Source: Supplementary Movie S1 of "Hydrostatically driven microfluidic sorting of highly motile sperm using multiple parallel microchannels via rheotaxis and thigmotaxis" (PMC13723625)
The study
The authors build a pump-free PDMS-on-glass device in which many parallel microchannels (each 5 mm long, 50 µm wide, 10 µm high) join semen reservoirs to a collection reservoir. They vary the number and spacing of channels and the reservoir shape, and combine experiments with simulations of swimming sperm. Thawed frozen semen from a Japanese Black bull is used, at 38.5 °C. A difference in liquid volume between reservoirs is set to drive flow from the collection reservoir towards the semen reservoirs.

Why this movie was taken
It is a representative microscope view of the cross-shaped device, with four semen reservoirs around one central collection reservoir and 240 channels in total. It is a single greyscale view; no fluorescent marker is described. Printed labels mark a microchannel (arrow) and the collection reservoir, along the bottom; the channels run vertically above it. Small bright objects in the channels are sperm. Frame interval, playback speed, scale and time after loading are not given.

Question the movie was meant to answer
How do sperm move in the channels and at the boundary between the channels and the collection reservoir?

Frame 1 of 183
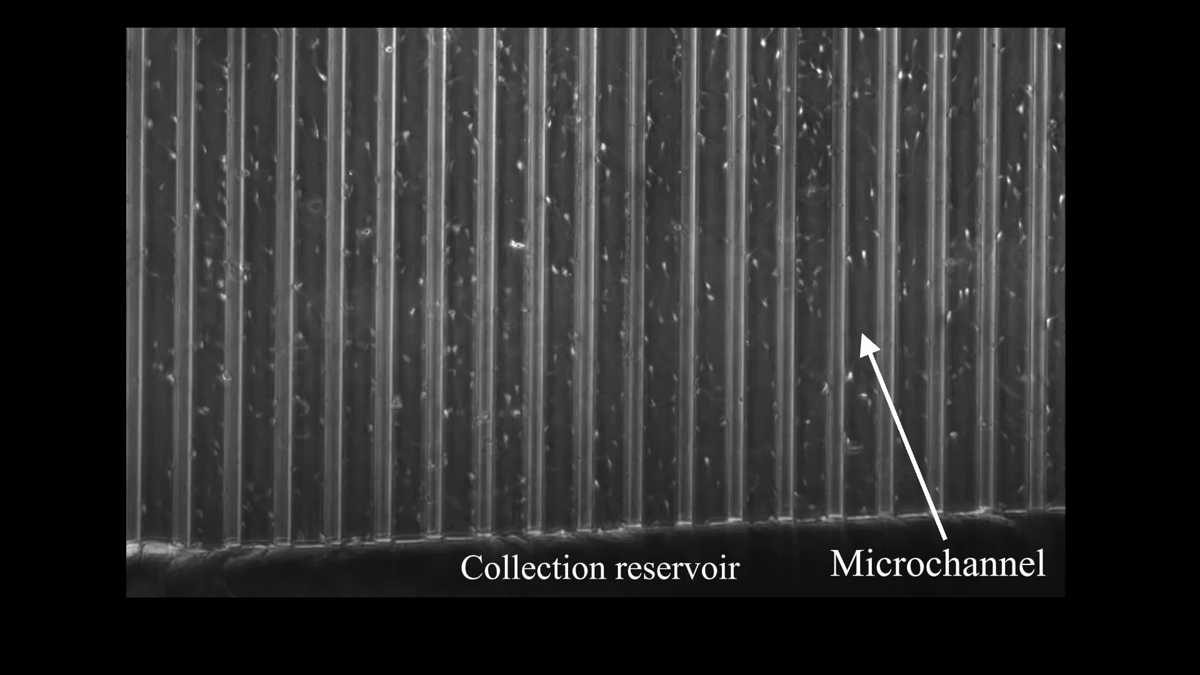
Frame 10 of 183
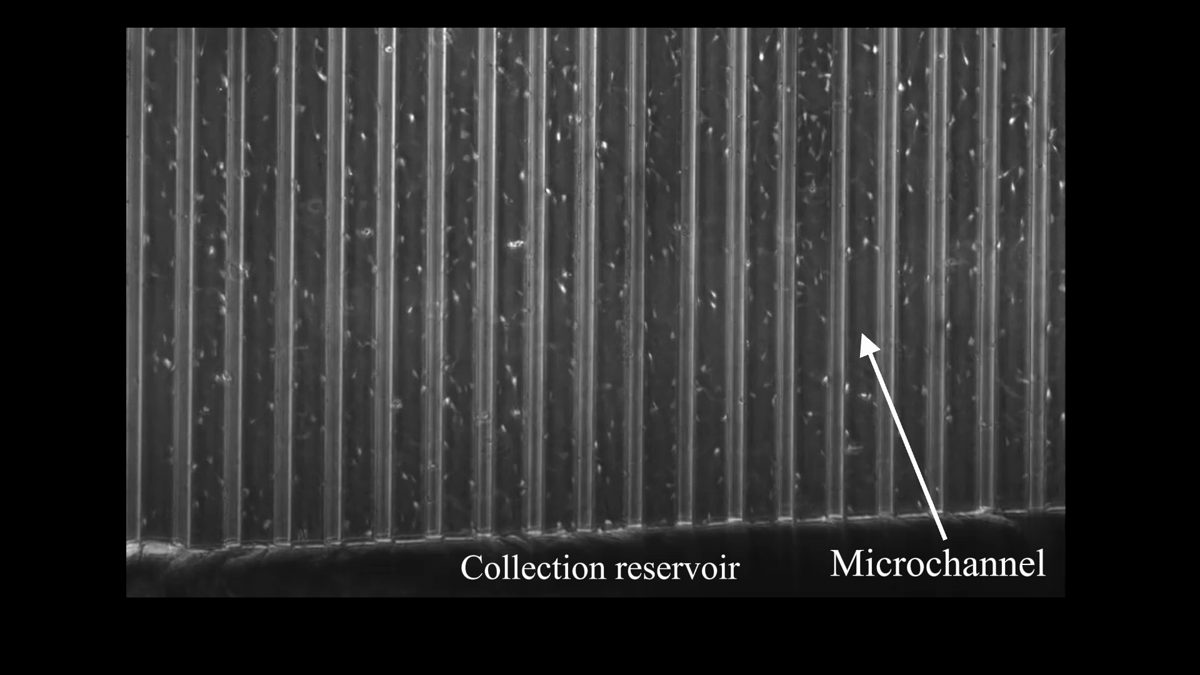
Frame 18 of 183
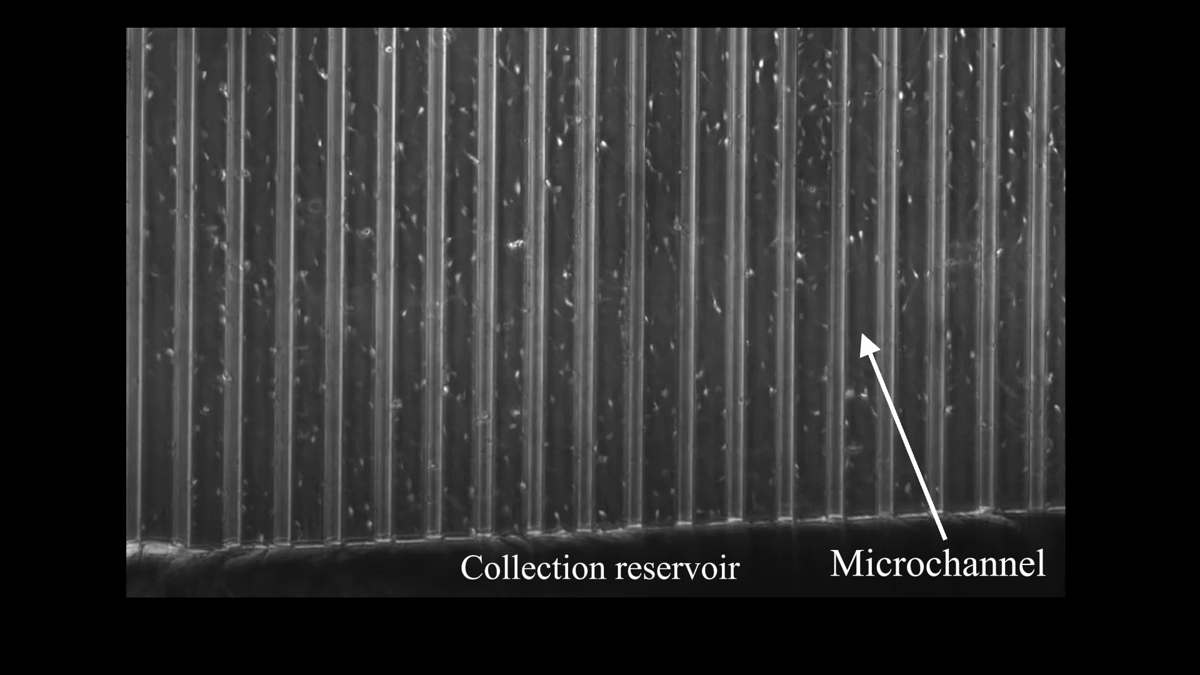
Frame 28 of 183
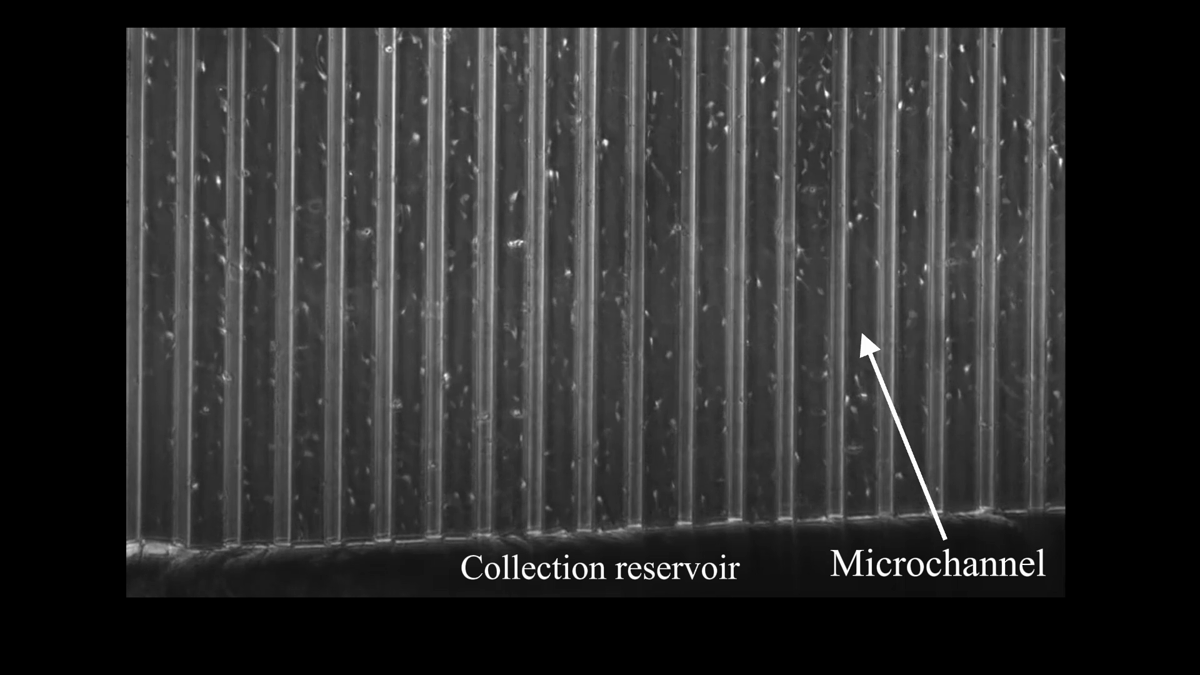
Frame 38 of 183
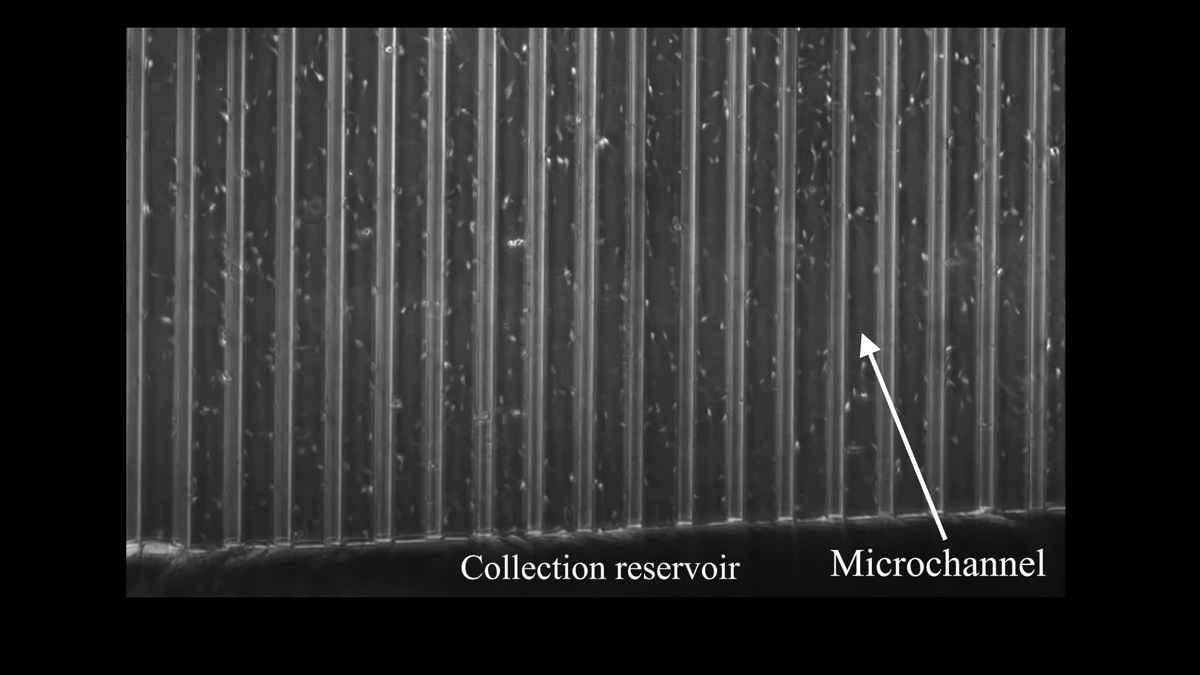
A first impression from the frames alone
Sperm keep their heading inside the channel: opposed streams with almost no U-turns. Frames: advancing and retreating cells share channels in every interval. The cells followed longest keep one direction throughout, including through pauses; I noted no clear in-channel reversal. Established knowledge: in shear near a surface, mammalian sperm tend to reorient upstream. Inference: in 50 x 10 µm channels heading may be fixed on entry and hardly revised, so the channel passes on orientation and does not rectify it. Collection would then depend on which way a cell faces as well as on whether it swims. This challenges the simple view that motility plus counterflow decides collection.

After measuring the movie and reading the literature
Confined bull sperm seldom turn around
In narrow channels bull sperm swim past each other in both directions and most keep their heading while in view, but a few do turn, so heading is persistent rather than fixed.

What could not be tested comes first: there is one movie, with no frame interval, no flow beads and one channel width, so no cause can be established. The claim that sperm almost never turn also met counter-examples.

The two opposed streams are real. After correcting for repeated and skipped frames, vertical velocity splits into two groups. At mid-field, 62 cells crossed towards the collection reservoir and 51 away from it, with upward cells in 16 of 17 channels.

Turning was harder to judge, because crowded crossings look like turns and ordinary trackers lose real ones. My first tracker missed 88% of artificial U-turns. A second recovered 84% of injected turns and 60-64% of those made by playing the movie backwards. Most of its 99 candidates look like two cells passing. That is largely a judgement by eye: the automatic test failed to clear 33 of 80, and some were seen only as kymographs.

A separate search found 114 track segments crossing the channel width. Of these 102 kept direction and 12 were flagged as reversed. I count two probable in-channel turns, one of them a full circle from outside the flagged set, and about six ambiguous ones. The second turner left at normal speed, so turning is not confined to sluggish cells. Against 52,893 px of summed path in 1,005 tracks, this is roughly 0.1 to 0.5 turns per 5 mm channel before correction for missed turns (inference). Heading is persistent over the short runs seen, typically 40 px, but "fixed on entry" is not supported.

The likeliest cause is ordinary. Bull sperm are about 75 µm long and hug walls and corners, and their rheotactic U-turns need a radius of one to two body lengths in a channel only 50 µm wide. The clip may also be shorter than the known 5-10 s turning response. Upward cells are slightly faster, which fits a weak flow in the designed direction but does not prove it.

The challenge to the device's logic is mostly the authors' own conclusion: they cite this movie for 155 exits and 107 re-entries and blame wall-following re-entry for limited yield. Opposed streams in rectangular channels are also known for human sperm. What remains is a modest, calibrated estimate that in-channel turns are few but present. The idea that narrow walls block upstream reorientation is not excluded, but the one probable turner with a clear outcome finished swimming upstream.

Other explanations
1. Tracking or viewing illusion hides turns: partly true. Controls bound it, but real turns were missed until a separate search, whose own sensitivity was not measured. 20% as main explanation.
2. The window is too short: 187 units, probably a few seconds (inference; frame interval not given), against 5-10 s for rheotactic realignment. Likely contributes, 50%.
3. Little or no flow, so no reason to turn: upward speed exceeds downward speed by an equivalent upward drift of 0.076 px/unit (95% 0.049-0.109), the designed direction, but slow cells have median -0.04 with both signs, and two populations of different speed would look the same. 25%.
4. Motile cells carried passively: excluded by two directions at similar speed within one channel.
5. Turning at the mouth supplies the upward stream: one clear down-then-up sequence (crop x375, t96-106); same-wall pairing 6 against null 3.2, p 0.06. A minor share is possible.

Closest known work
Nearest: PMC13723625 (source, opened): same movie, two-way traffic and re-entry counted; no in-channel turn count found. What is left as new is only a calibrated estimate that in-channel turns are few but present.
PMC7299960 (opened): human sperm in 5 mm rectangular channels without flow, similar numbers each way, opposed lanes from cell-cell scattering. Here side-wall use shows no such lanes (left/right: down 120/161, up 108/127).
PMC4876399 (opened): bull sperm corner and wall swimming in small channels, imaged in cross-section; no reversal data in the passages read.
PMC4031982 (opened): bull and human rheotaxis; U-turns after imposed flow reversal in 5-10 s, radius one to two sperm lengths at low viscosity.
PMC4448824, PMC5827459, PMC9867731: search openings only.

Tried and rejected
Momentum tracking as evidence of no turns (12% sensitivity). Automatic crossing-versus-turn test (33 of 80 uncleared, because cells change speed at crossings). Mouth bounce as main source of upward cells (chance-level pairing). Wall-handed lanes. Channel differences in traffic direction: uneven at some lines (chi-square 32-36 on 16 df), not at others (12-19); not pursued. My readings of zero in-channel turns, and of turners as all slow and away from walls, were both dropped after checking positions in a check.

